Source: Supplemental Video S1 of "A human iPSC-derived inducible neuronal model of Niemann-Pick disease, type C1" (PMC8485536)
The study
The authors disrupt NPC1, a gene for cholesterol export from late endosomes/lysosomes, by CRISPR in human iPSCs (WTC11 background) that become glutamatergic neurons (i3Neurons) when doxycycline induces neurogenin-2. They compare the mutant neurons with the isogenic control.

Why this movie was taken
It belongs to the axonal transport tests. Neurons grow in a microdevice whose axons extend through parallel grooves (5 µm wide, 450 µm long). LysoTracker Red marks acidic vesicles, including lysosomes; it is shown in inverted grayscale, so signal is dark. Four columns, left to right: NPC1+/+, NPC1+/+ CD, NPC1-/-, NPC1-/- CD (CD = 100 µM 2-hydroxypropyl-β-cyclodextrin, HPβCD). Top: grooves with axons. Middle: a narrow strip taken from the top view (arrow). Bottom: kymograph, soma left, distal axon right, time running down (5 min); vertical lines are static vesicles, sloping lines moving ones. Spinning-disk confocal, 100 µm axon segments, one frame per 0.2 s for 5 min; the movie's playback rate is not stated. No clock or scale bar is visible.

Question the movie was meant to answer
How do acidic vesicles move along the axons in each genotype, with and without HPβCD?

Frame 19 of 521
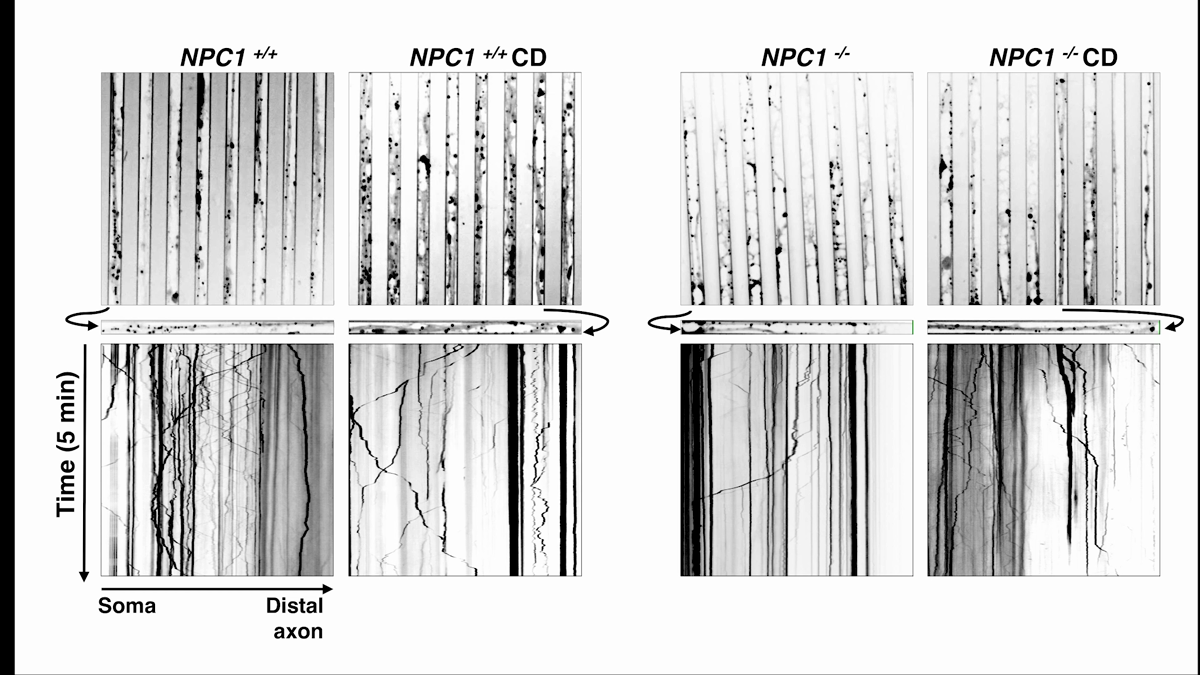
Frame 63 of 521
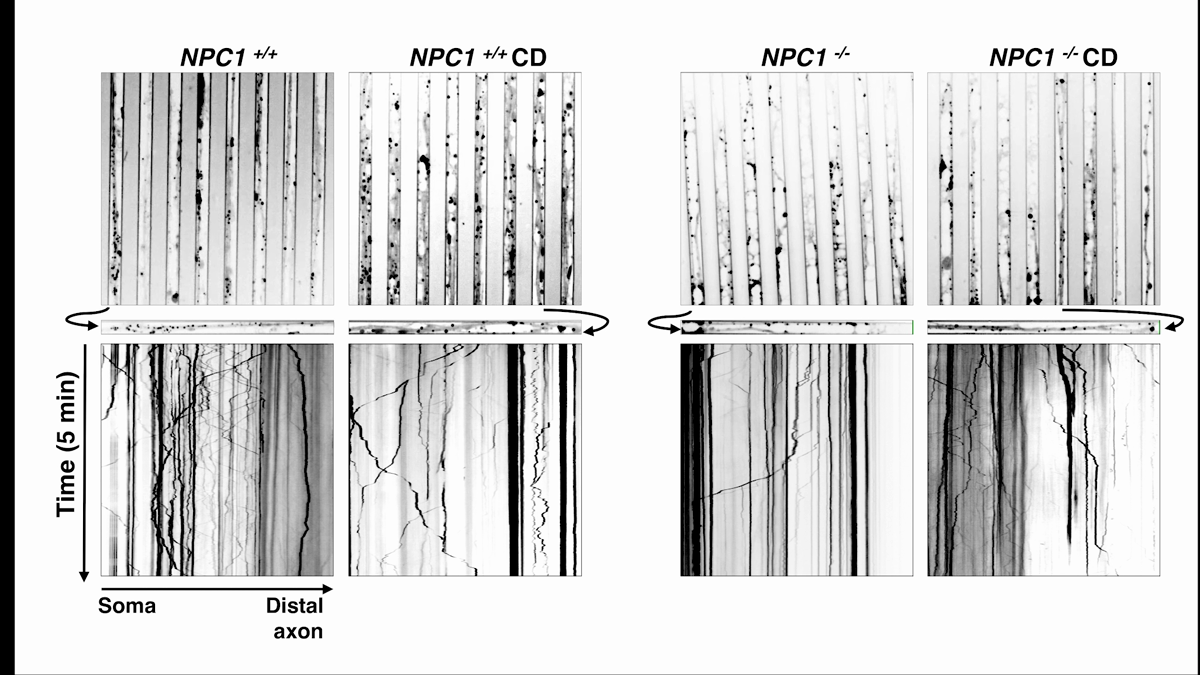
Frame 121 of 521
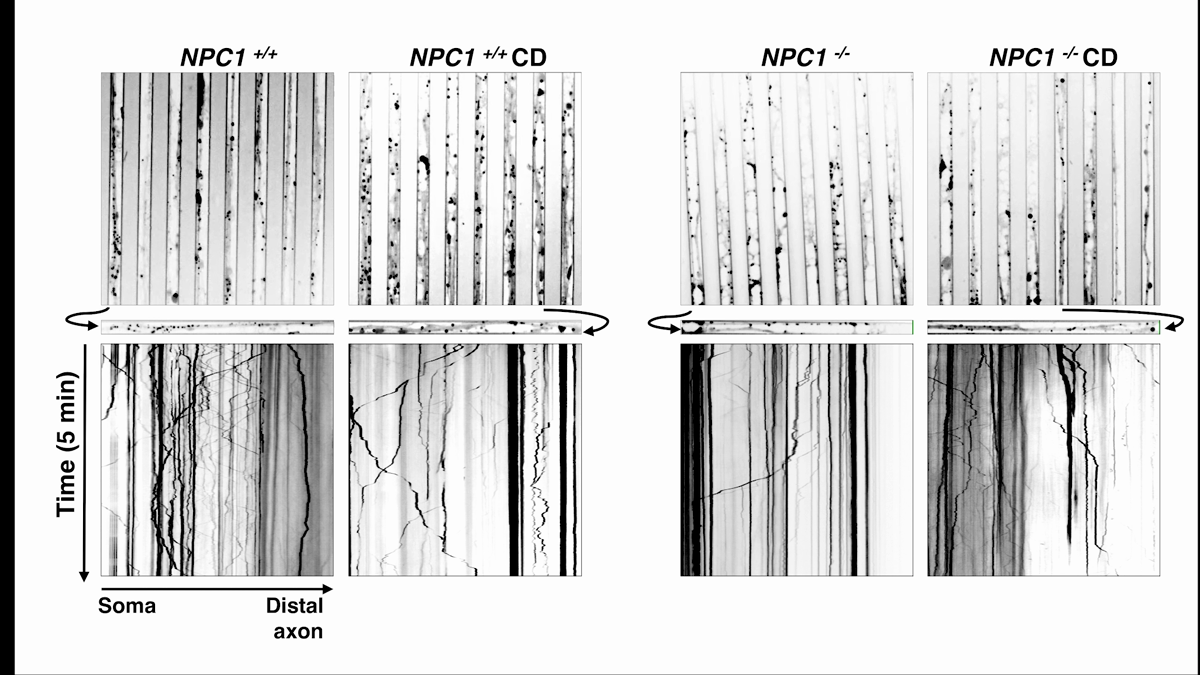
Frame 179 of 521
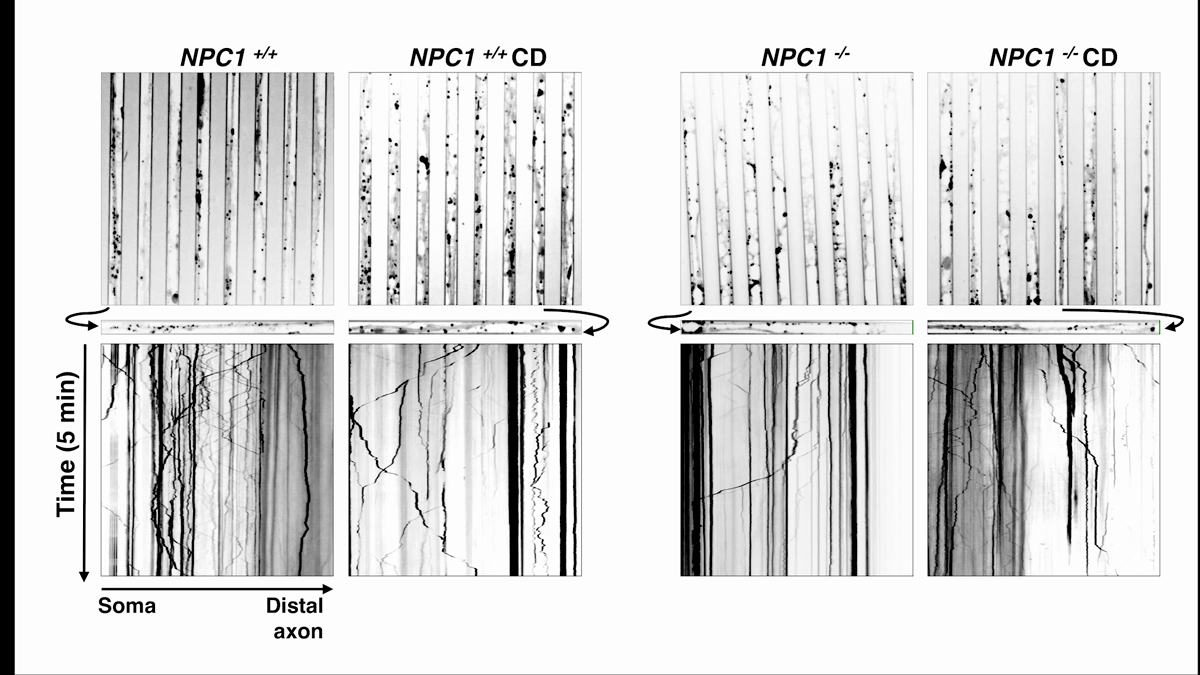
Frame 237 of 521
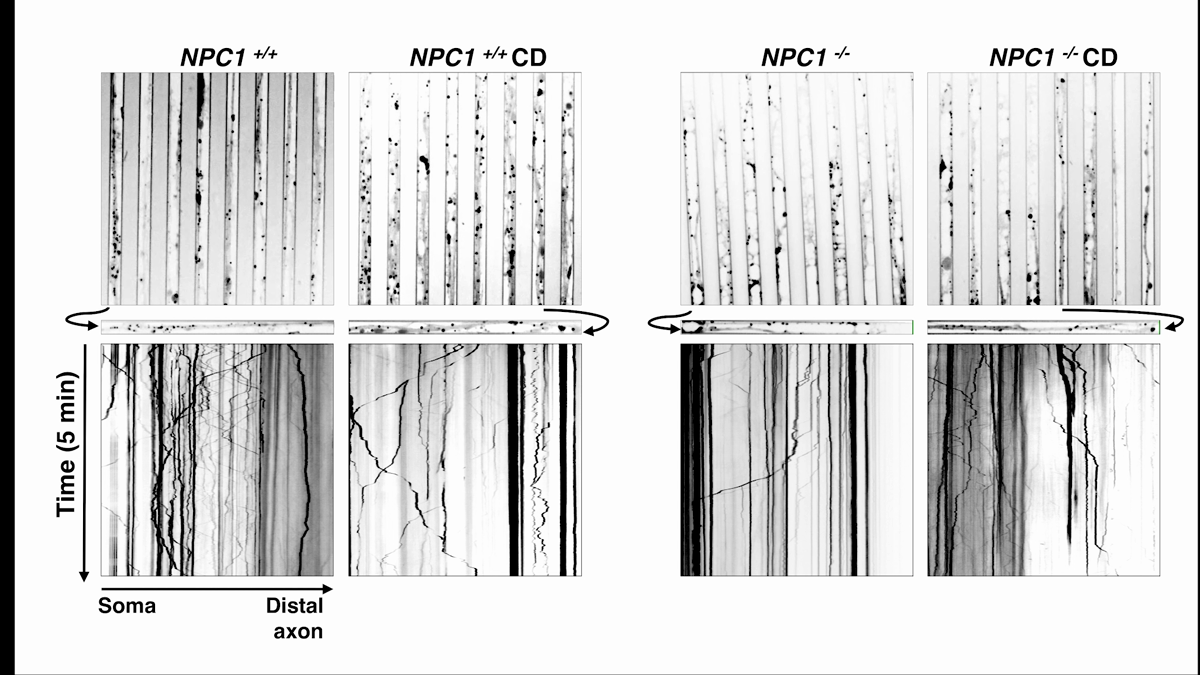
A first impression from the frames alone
Motility is concentrated in one groove, so mutant axons may be either almost fully arrested or permissive. Directed stretches were very uneven between grooves. In the untreated mutant, 8 of 9 lay in the kymographed groove, leaving 1 in the other seven. In the treated mutant, 22 of 36 lay in the kymographed groove, leaving 14 in the other seven. The displayed strip therefore understates the arrest. Outside the selected grooves the contrast between untreated and treated mutant is proportionally larger (1 against 14). The inference is that stalling and HPβCD response may be set per axon, for example by cholesterol load, microtubule state or neuronal health, and not evenly for every vesicle. Selection of lively grooves and different axon numbers per groove could give the same pattern. The counts are stretches, not unique vesicles.

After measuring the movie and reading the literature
Vesicle traffic differs sharply between neighbouring axon grooves
In the one untreated NPC1-mutant field shown, nearly all vesicle movement is in one of eight grooves, the one the authors displayed; control and treated fields are also uneven but less so, and the movie cannot tell whether single axons, axon health or chance is the cause.

Acidic vesicles travel along axons to be degraded near the cell body. The paper reports that most stall in NPC1-mutant neurons and that cyclodextrin frees some. The first reader saw movement concentrated in the groove chosen for each kymograph and proposed that arrest is set axon by axon.

What cannot be tested comes first. There is one field per condition, axons are not resolved, and cholesterol is not labelled. Cause is therefore open.

I made kymographs for all 32 grooves. In the untreated mutant, 7 of 7 stretches, or 12 of 14 at a lenient threshold, lie in groove 1, the displayed one. They probably represent about five vesicles. Artificial runs placed in the quiet grooves were all recovered, so their stillness is real.

In the treated mutant the claim is overstated: the displayed groove holds 10 of 33 stretches, not 22 of 36, and 7 of 8 grooves show movement. Outside the displayed groove the contrast stands: 0-3 stretches against 23-30.

Controls were missing from the reader's account. They are uneven too: normal grooves range from 0 to 22 stretches. Unevenness as such is thus not specific to the mutant. However, control unevenness alone would seldom place the mutant's movers in one groove (P 0.005 for five of five, 0.05 for a cautious five of seven). This counts against calling it wholly ordinary, so I lowered that reading to about 45%.

A clean per-axon switch is not seen. Moving and persistently static vesicles share both edges of mutant groove 1, and the busiest third of all 16 active grooves tested also holds static ones. Several axons may share a track, so the idea is weakened, not excluded; I give it about 17%.

Many quiet mutant grooves are packed with rounded clear compartments, while several treated ones hold a smooth fibre. Failing axons could explain the silence, but my structural measures did not predict motility. Vesicle number is not enough, though it did track motile signal within the mutant field (rho 0.71).

The paper plots pooled averages from six neurons, without groove distribution or a selection rule; Figure 4A's mutant kymograph shows the same event as groove 1. In this one field the display understates the arrest. The closest comparison opened found little difference between channels in motor neurons. What is left as new is a field-level distribution, a lead worth replicating and not a mechanism.

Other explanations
1. Degenerated or ballooned neurites in quiet grooves, about 20%. For: most quiet mutant grooves are packed with rounded clear compartments, while mutant+CD grooves 2, 5, 7, 8 have a continuous fibre. Against: structural indices did not predict motility in mutants (rho -0.30, P 0.26; cross-walls -0.14, P 0.61); within the mutant field the longitudinal-gradient index had the opposite sign (0.49, P 0.22); mutant+CD groove 6 is compartmented yet moves, groove 8 has a fibre and hardly moves; WT+CD has many cross-walls and much motion. I scored content after seeing motility, so not blind.

2. Mutant-specific per-axon set point (cholesterol, microtubules), about 17%. For: concentration beyond blob number (P about 0.0006 for 5 movers, 0.0035 for 4) and beyond control unevenness. Against: controls cluster too; movers and static vesicles share tracks; axons and cholesterol not measured.

3. Vesicle number: not a full explanation. Grooves 3 and 6 have 38 and 36 blobs and 0 stretches at threshold 18. Yet within the mutant field motile fraction does rise with blobs (rho 0.71, P 0.05, n=8), so a partial role stays open; WT+CD shows the reverse (rho -0.77).

4. Insensitivity or artefact, about 3%: injected runs recovered, walls covered. Very dim or fast, sub-sampled runs could be missed.

5. Remainder: chance or local culture differences. Choice of lively grooves changes the display, not the silence of the others.

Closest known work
Nearest: PMC8485536 (opened), same data: arrest and HPbetaCD improvement as pooled averages. Left as new: the groove distribution in this field and that the displayed groove understates its arrest.
PMC6233479 (opened at passages): LysoTracker in microchannels of iPSC motor neurons; compared one channel with another and found mostly <10% pairwise differences. Same kind of comparison, opposite outcome; no NPC1.
PMC8833886 (opened at passages): NPC1/NPC2 patient neural cells; moving lysosomes reduced in one line only; pooled tracks per video.
PMC8748971 (opened at passages): JIP3-null i3Neurons with scaffold damage throughout each affected axon; axon-wide state, different gene, no motility clustering test.
PMC8302662 (opened at passages): ER-lysosome contacts; not close.
PMC12699314, PMC11772938 (abstract openings only): axonal imaging methods. Ten searches returned nothing stating groove- or axon-clustered arrest in NPC1 neurons; absence from openly licensed abstracts is weak evidence.

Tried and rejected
Structure-tensor and cross-wall counts as predictors of motility: no significant relation. Window missing wall-hugging vesicles: widened, same result. Low sensitivity in quiet mutant grooves: rejected. Vesicle number as sole cause: rejected, though rho 0.71 within the mutant field. Control unevenness as sole cause: disfavoured, not excluded. Single permissive axon in mutant groove 1: not supported, since movers use both edges. Limits: stretches are track fragments, so P values are indicative; with counts cut to a third, mutant+CD clustering is no longer above chance (chi2/df 0.9). Injected runs were recovered less often in the busy mutant+CD grooves 2, 5, 8 (2/4 to 3/4), so treated counts may be low.

